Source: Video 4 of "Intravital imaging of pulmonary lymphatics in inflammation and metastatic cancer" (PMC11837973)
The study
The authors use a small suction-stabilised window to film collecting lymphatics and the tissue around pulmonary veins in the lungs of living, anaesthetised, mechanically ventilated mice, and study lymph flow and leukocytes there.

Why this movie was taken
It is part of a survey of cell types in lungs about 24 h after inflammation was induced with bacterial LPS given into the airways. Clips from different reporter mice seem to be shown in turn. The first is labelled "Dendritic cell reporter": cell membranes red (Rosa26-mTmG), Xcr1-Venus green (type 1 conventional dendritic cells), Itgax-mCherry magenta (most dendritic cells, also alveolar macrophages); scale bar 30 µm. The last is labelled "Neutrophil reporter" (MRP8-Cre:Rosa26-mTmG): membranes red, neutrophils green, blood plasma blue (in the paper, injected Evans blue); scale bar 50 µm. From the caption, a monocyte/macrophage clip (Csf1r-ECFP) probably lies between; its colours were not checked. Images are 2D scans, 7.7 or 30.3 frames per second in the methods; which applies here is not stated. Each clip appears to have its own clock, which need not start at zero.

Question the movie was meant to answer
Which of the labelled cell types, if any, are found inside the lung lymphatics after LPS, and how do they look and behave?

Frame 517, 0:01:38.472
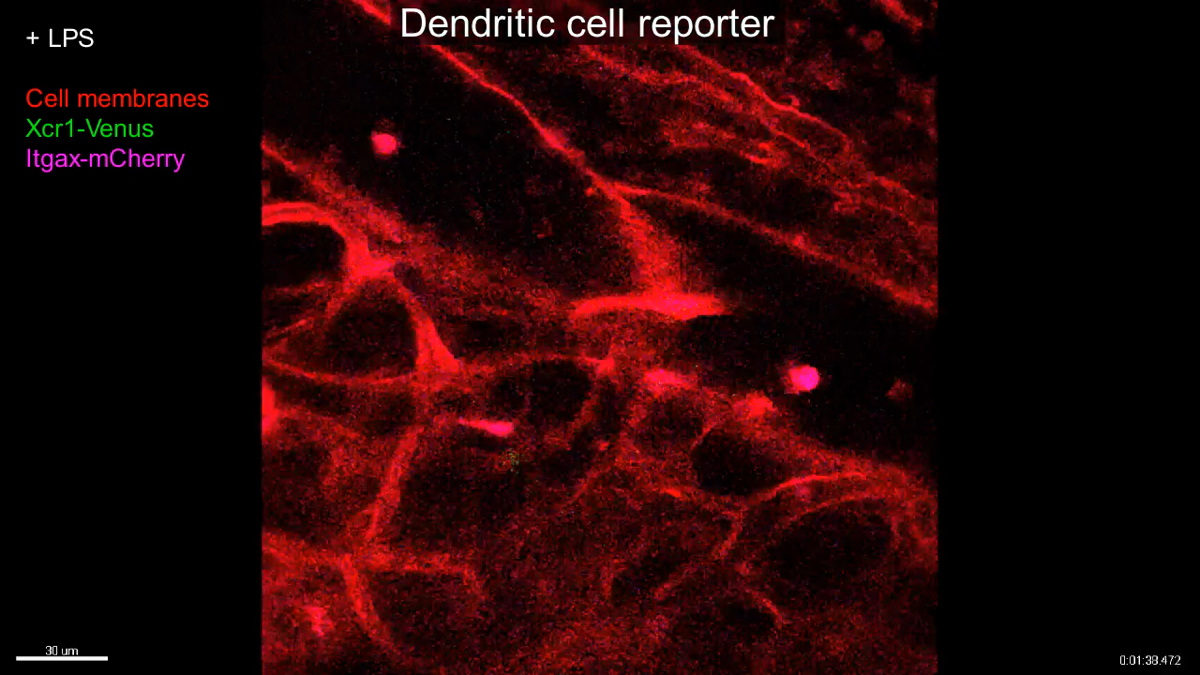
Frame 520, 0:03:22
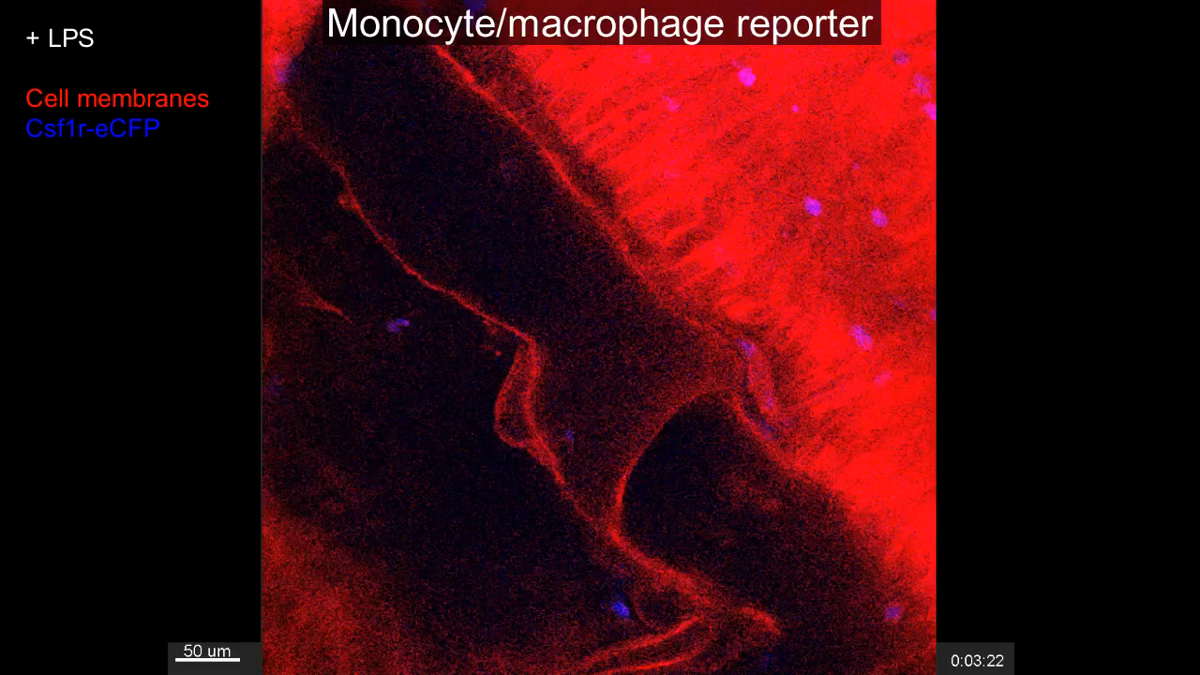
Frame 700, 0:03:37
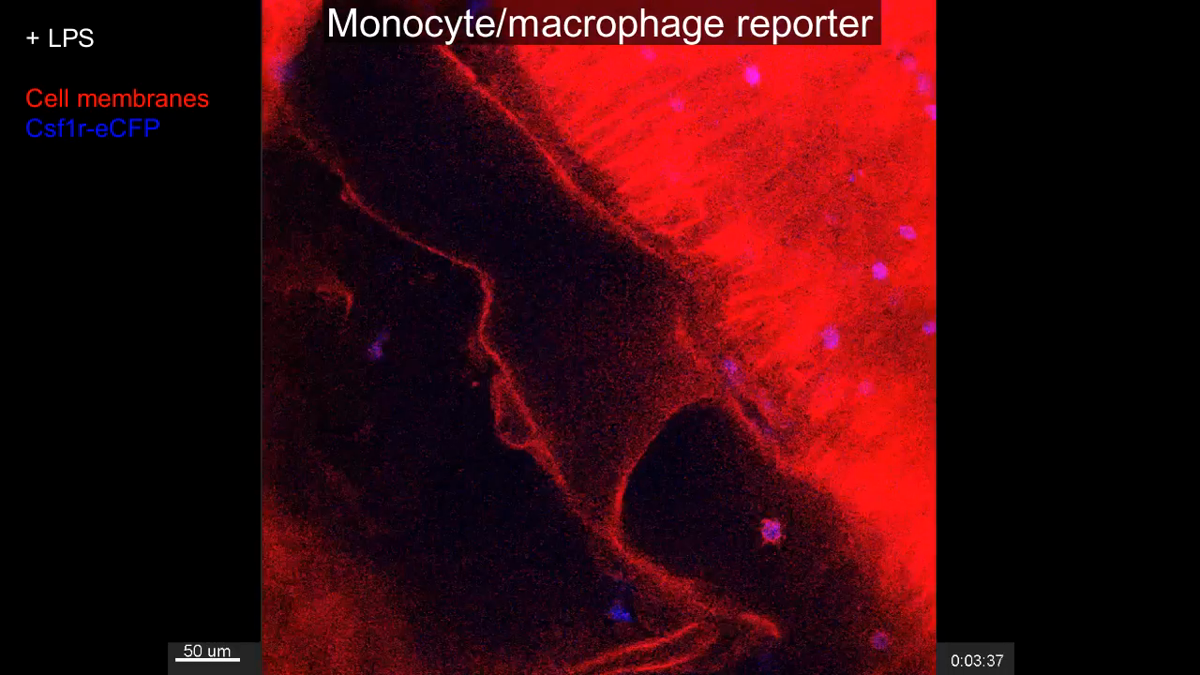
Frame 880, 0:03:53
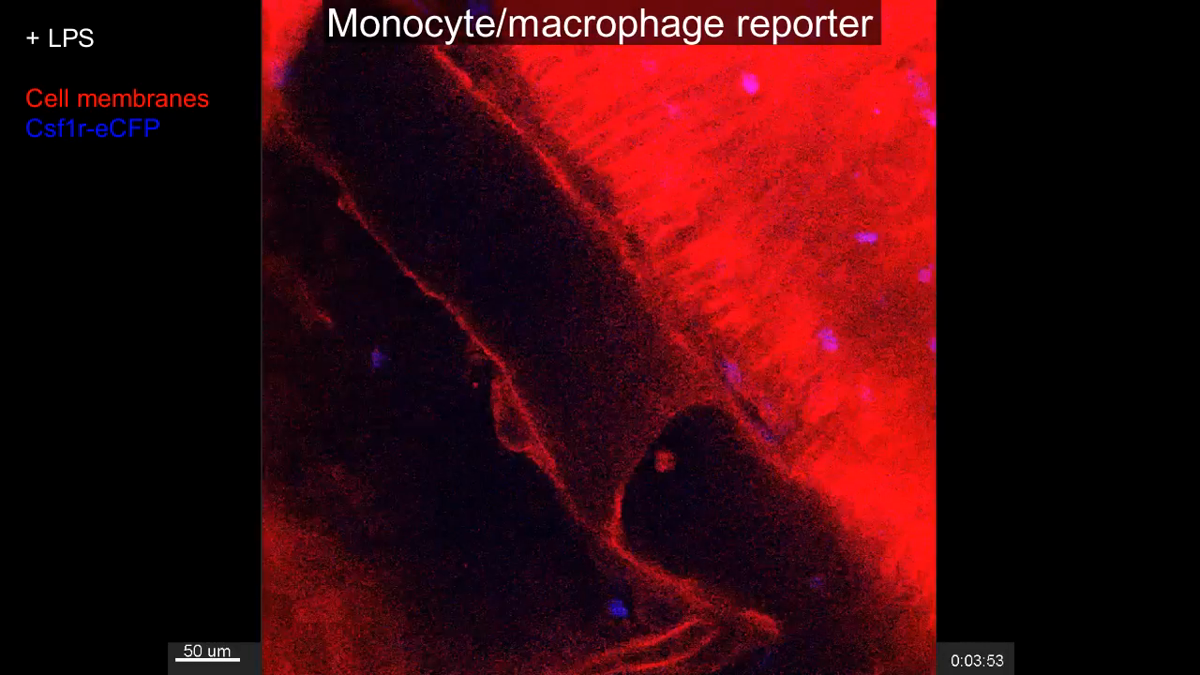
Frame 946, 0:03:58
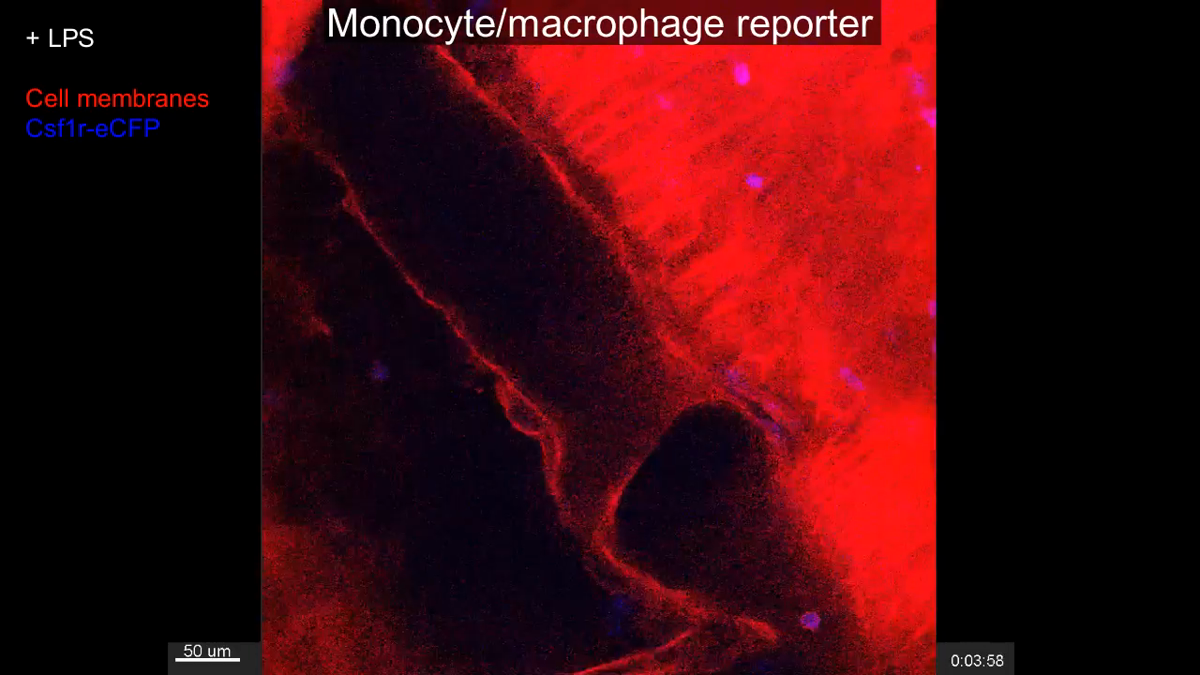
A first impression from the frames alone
Some 'tissue' Csf1r-eCFP cells may be travelling, not resident. Seen: two eCFP cells lie side by side in frames 520-616, change relative position from 657 and are almost one above the other by 698-781. An eCFP cell near the top of the tissue and the signal beside the leaflet's attachment hold roughly constant places. If matched correctly, the faster cell moves about 100 µm in about 20 s (roughly 5 µm/s), broadly along the vessel axis. Similar eCFP cells appear at shifting places in 822-945. This weakens the notes' claim that these cells only follow the tissue. Inference: monocytes may be rolling slowly in a vein or vessel of the muscle sleeve; micrometres per second is too fast for interstitial crawling. That would put blood-borne and lymph-borne cells of this lineage side by side.

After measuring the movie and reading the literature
Some 'tissue' monocyte cells travel, probably in vein
In one field of inflamed mouse lung, some blue monocyte-reporter cells that look like part of the muscle beside a lymphatic steadily travel at about 3-13 micrometres per second while others stay put, probably because they are rolling or gliding inside the pulmonary vein beneath the muscle.

What cannot be settled comes first. This clip has no plasma dye and no endothelial label, the blood-flow speed is unknown, and no uninflamed Csf1r control was found. Compartment, rolling and LPS dependence are therefore inferred or untested, and all Csf1r data come from one field.

The first reader suspected that some Csf1r-eCFP cells in the muscle beside a lymphatic are passing through. Tracking confirms the movement: 4 of 12 tracks in that tissue travel, three cell-sized and one small object. After subtracting a stationary cell, the two 'side by side' cells cover 111 µm in 24 s and 90 µm in 36 s. An elongated cell crosses 67 µm in 6 s, turning as it goes. Their mean speeds are 2.7-13.4 µm/s. Stationary cells drift at 0.1-0.2 µm/s, though an early shift leaves them with 11-21 µm net displacement. Breathing and heartbeat shake the tissue but do not carry cells along. Travel is stop-and-go, with some windows near or slightly below zero.

Video 3 shows the same field earlier: 8 of 22 tracks move the same way at 2-17 µm/s, while most of the others barely move and two short ones go elsewhere. These tracks are uncorrected, may be fragments, and are not a second animal. The authors mark only a lymphatic roller there.

The pulmonary vein under its muscle sleeve is the likeliest place. Lanes spread over about 40 µm, perhaps 70 in Video 3, too wide for a capillary but not for another small vein. In other mice the same muscle lies over a dye-filled vein. There one neutrophil moves at about 21 µm/s in Video 4, and 4 of 15 tracks at about 11-25 µm/s in Video 3's dyed-vein and muscle zone. Video 5's label calls the equivalent tissue 'pulmonary venous blood'. Red brightness does not cleanly separate movers from stationary cells, so it is little help. Crawling is too slow: ECFP monocytes patrolling in explanted lung make about 10 µm per minute.

The paper's passages and Figure 3 treat these reporter cells only in lymphatics; other figures were not opened. Rolling in inflamed vessels is a classic process and monocytes in large lung vessels are known, so this is a new case of a known kind. The practical point is modest but useful: some eCFP cells that look like tissue cells here are travelling. The decisive test is the same reporter with plasma dye and an endothelial label, with and without LPS.

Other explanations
1. Another small vein of the muscle sleeve, about 12%. For: no lumen edge is visible and the secure lane spread, about 40 µm, allows it. Against: too broad for a capillary; the large vein is the expected neighbour.
2. A lymphatic or lymph space over or under the muscle, about 4%. For: similar direction and overlapping speed (one lymph cell about 16 µm/s). Against: the movers lie in saturated striated muscle, not the dark lymphatic lumen.
3. Focus changes and wrong matching, about 2% for all movers, more for single late joins. Against: continuous paths at 0.25 s.
4. Breathing, heartbeat or line-scan motion, about 1%. Against: stationary neighbours.
5. Interstitial migration or patrolling crawl, about 1%. Against: 4 and 10 µm/min in explanted lung, some 16-80 times slower than the Video 4 movers.
Within the vein: slow drift near the wall instead of rolling cannot be excluded. Cell type: another Csf1r-eCFP+ blood cell, about 20%.

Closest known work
Nearest paper opened: PMC4521583 (passages). MacBlue Csf1r-ECFP monocytes patrol inside large vessels of explanted, steady-state lung at about 10 µm/min. Same: reporter family, large lung vessels. Left as new: in vivo, LPS-inflamed, perfused lung, travel at 2.7-13 µm/s in what is probably the muscle-sleeved pulmonary vein, in one field.
PMC11837973, the source (opened in passages): leukocytes rolling on lymphatic endothelium, same field in Video 3; differs in compartment.
Not opened: PMC11430110 (its preprint); PMC4138162 (MacBlue eCFP in Ly6C+ and Ly6C- monocytes, from the abstract); PMC4396399 (venular rolling in cremaster); PMC5742122 (patrolling review); PMC7010807 (beating heart). Searches of open titles and abstracts found no pulmonary-vein monocyte rolling; that is a limited search.

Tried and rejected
Small eCFP particles: automatic detection gave mostly one stationary spot, so nothing is claimed beyond one small moving object. A common breathing correction from distant landmarks was dropped because their displacements barely correlate. A second lymph-cell fit mixed in a fixed wall cell and is not used. The darker-strip argument was downgraded because stationary and moving cells overlap in red level. The first neutrophil detector failed and was replaced. Video 3 detections were swamped by white annotation lines and redone with masking. An earlier lane-width figure of 50 µm for Video 4 was wrong; a check gives about 39-42 µm.

